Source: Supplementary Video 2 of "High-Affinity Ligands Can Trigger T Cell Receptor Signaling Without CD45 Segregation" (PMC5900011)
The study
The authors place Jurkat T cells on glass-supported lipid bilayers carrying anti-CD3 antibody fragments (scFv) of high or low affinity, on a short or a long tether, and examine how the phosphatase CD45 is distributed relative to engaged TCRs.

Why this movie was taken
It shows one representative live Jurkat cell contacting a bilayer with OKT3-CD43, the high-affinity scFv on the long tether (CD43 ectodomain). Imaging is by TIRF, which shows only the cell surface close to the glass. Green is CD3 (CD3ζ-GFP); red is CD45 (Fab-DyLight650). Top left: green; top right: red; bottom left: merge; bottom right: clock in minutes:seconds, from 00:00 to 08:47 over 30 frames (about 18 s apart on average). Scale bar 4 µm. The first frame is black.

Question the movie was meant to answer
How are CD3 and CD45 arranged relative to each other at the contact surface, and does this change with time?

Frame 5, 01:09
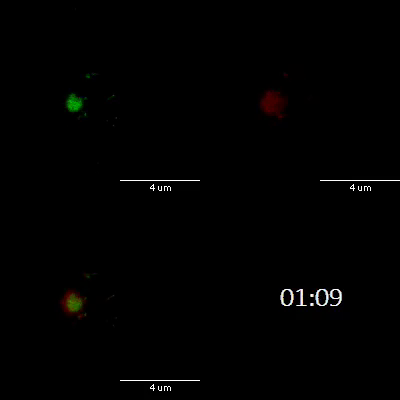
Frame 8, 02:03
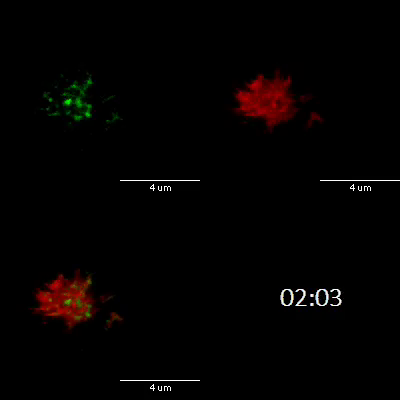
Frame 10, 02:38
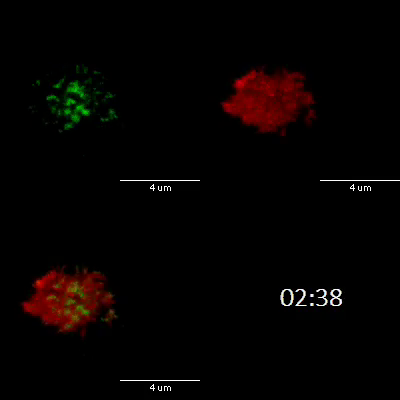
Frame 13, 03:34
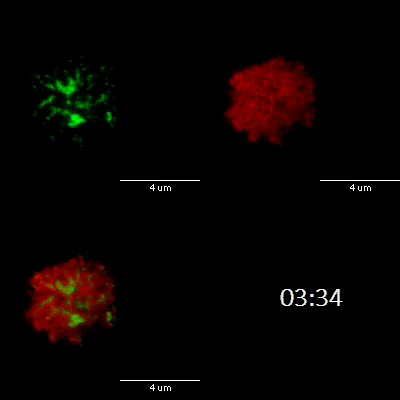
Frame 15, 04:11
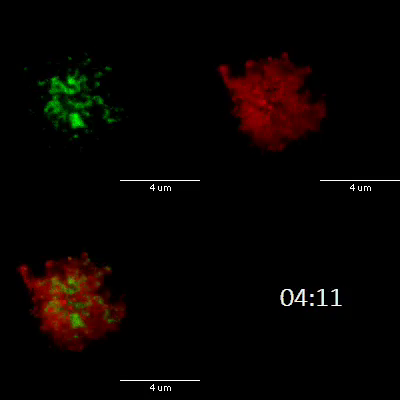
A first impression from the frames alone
The most persistent CD45 dip lies at the original landing site. In the fixed close-up, the small dim CD3 streak with the deepest CD45 dip (03:34-05:40) lies within roughly 0.2-0.3 µm of the centre of the first CD3 patch (00:17-01:09). The notes describe both but do not connect them. This spot has the oldest contact yet not the brightest CD3, so both signals are modest there. Possible causes are the longest time for CD45 to leave, a slightly lifted or pitted membrane, receptor uptake, or CD3-bearing vesicles budded into the cleft; in other T cell synapses TCR-bearing vesicles are released centrally. The position match is visible; the idea that the contact keeps a memory of its first site is inference.

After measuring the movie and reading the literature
Lowest CD45 spot overlaps landing site by position
In one cell of one the lowest CD45 spot lies where the cell first touched down, but CD45 there returned to normal in between, and one movie cannot separate a memory of landing from thinning near the middle of the contact.

Two tests that the idea needs cannot be run here: a second cell on this ligand that lands off-centre, and a neutral membrane dye. What follows is one cell of one.

The position match is real. Averaged over frames 13-20, the deepest interior CD45 dip lies 0.12 µm from the centre of the first CD3 patch. Seven settings and about 90% of frame resamplings agree. Scrambled maps of the same texture do this in 0.7% of trials, or 2.2% for any of the top three. The lead is small, 0.62 against 0.65, and the site was picked after looking.

The history is interrupted. CD45 at the spot was already somewhat low at frames 3-6, by 13-20% after a smooth fit, though not a local minimum. It was normal at frames 7-8, low at 9, normal or high at 10-11, while the first CD3 patch broke up, and then fell steadily from frame 12 to the end as CD3 returned. A planted dip of 40% would have been seen in frames 2-8, so the late dip was not there from landing. An early shallow deficit was, and I had missed it in my first draft.

My preferred reading is partial CD45 thinning around the inner contact after spreading. Two other dips in this region, at sites covered later, also deepen by frame 20, and the paper shows a central CD45-poor area in another cell with this ligand (Fig. 7). Evidence also runs against it: CD45 is ordered better by distance from landing than from the footprint centre (0.56 against 0.25, then 0.68 against 0.41). The best-fitting centre is neither, but lies nearer landing. Memory is therefore not excluded, at about one chance in ten.

CD45 at the spot is lower than its moderate CD3 predicts, in the lowest 0.1% of pixels. A slightly raised membrane could add to this; TCRs raised by about 100 nm within a central ring are known (PMC8587899). CD3 there brightens while CD45 falls, so height alone is not enough. The cause is untested.

The other movie, with the short ligand, does not repeat the claim: its landing cluster excludes CD45 but is not the deepest hole, and later fills to 1.5 times the footprint median.

The paper reports gradual partial segregation with this ligand (Figs 5, 6, S2). I found no landing-site link in what I read or searched. What remains new is the overlay in one cell.

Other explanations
1. Height: membrane near the middle slightly raised or pitted, alone or with the main explanation: about 40%, overlapping. For: CD45 below the CD3 trend (lowest 0.1%); PMC8587899 found TCRs inside a central ring raised by about 100 nm. Against: CD3 at the dip rises from 23 to 127 grey levels between frames 11 and 30 while CD45 falls. Test needed: membrane dye.
2. Memory of first contact: about 12%. For: position match (0.7% by scrambling); landing is a better centre than the footprint; CD45 already low by 13-20% in frames 3-6 and low at frame 9; the area first covered at frame 2 has the lowest CD45 in frames 9-12 (1.06 against 1.08-1.19 for areas covered at frames 3-8) and 26-30 (0.87 against 0.93-1.34). Against: the deficit vanishes in frames 7-8 and 10-11; that area is not lowest in 13-16 or 17-20 (1.11 against 1.08; 0.98 against 0.96) nor clearly in 21-25 (1.01 against 1.00); the CD45 landing centre (106,71) stays mostly 0.7-1.2; video 1 refills. Age is almost distance from landing, and pixels are not independent.
3. Chance among near-tied dips: about 15%, overlapping. For: 0.62 against 0.65; 2.2% for any of three, before choosing after the fact. Against: stable ranking.
4. Central vesicles or uptake: about 10%. For: known central release (PMC6748831). Against: no release event or distinct punctum recognised; no marker.
5. Drift, channel offset, compression: under 10%. Panels and merge align to 0.0 px, which does not test optical offset. In frame 2 CD3 sits 2-3 px right of the CD45 disc, so an offset could make part of the early deficit.

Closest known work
Nearest: PMC5900011 (source, opened): partial CD45 segregation growing over 3-10 min with the same ligand, with a central CD45-poor area in Fig. 7. Left as new: only that in one cell the deepest spot overlies the landing site.
PMC8587899 (opened, passages): TCRs in a central patch inside a TCR ring raised by about 100 nm. Differs: pMHC with ICAM-1, fixed cell, no landing history.
PMC5821895 (opened, passages): TCR-CD45 separation grows in new contacts over tens of seconds on anti-CD3 glass. Differs: nanoscale, no later memory followed.
PMC8222282 (opened, passages): CD45 excluded from microvillus tips before contact. Could relate to the shallow early deficit; differs in method and scale.
PMC6748831 (opened, passages): central TCR vesicles, CD45 not enriched. Needs markers absent here.
PMC12936205 (opened, passages): outward TCR movement in primary T cells; Jurkat movement mainly inward. Not a match.
Abstracts only: PMC8488633, PMC10036606, PMC9963302, PMC7618792.
No search result described a landing-site memory of CD45; searches cover titles and abstracts only.

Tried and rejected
Withdrawn from my first draft: that CD45 at the spot equals its surroundings for the first two minutes. Edge-matched comparison shows a 15-26% shortfall in frames 3-6, 13-20% after a smooth fit. Also withdrawn: that the frame-2 area is no lower than its neighbours throughout frames 9-20; in 9-12 it is slightly lower. Also weakened: the footprint-centre explanation.
Broad landing zone: at or near the minimum when rotated about the footprint centre (0.80 against median 0.97, 13-20), yet 6-10% of equal interior boxes are as low. Single-frame minima: often at edges or noise. Age by first frame: not separable from distance to landing in one cell; in video 1 CD45 does not follow age in order. Best-centre fit in frames 9-12 falls at the edge, (112,96), and was not used. Drift marks: none usable. Positive controls: the finder gets video 1's evident holes at 0.01-0.2, and a planted 40% dip is recovered.

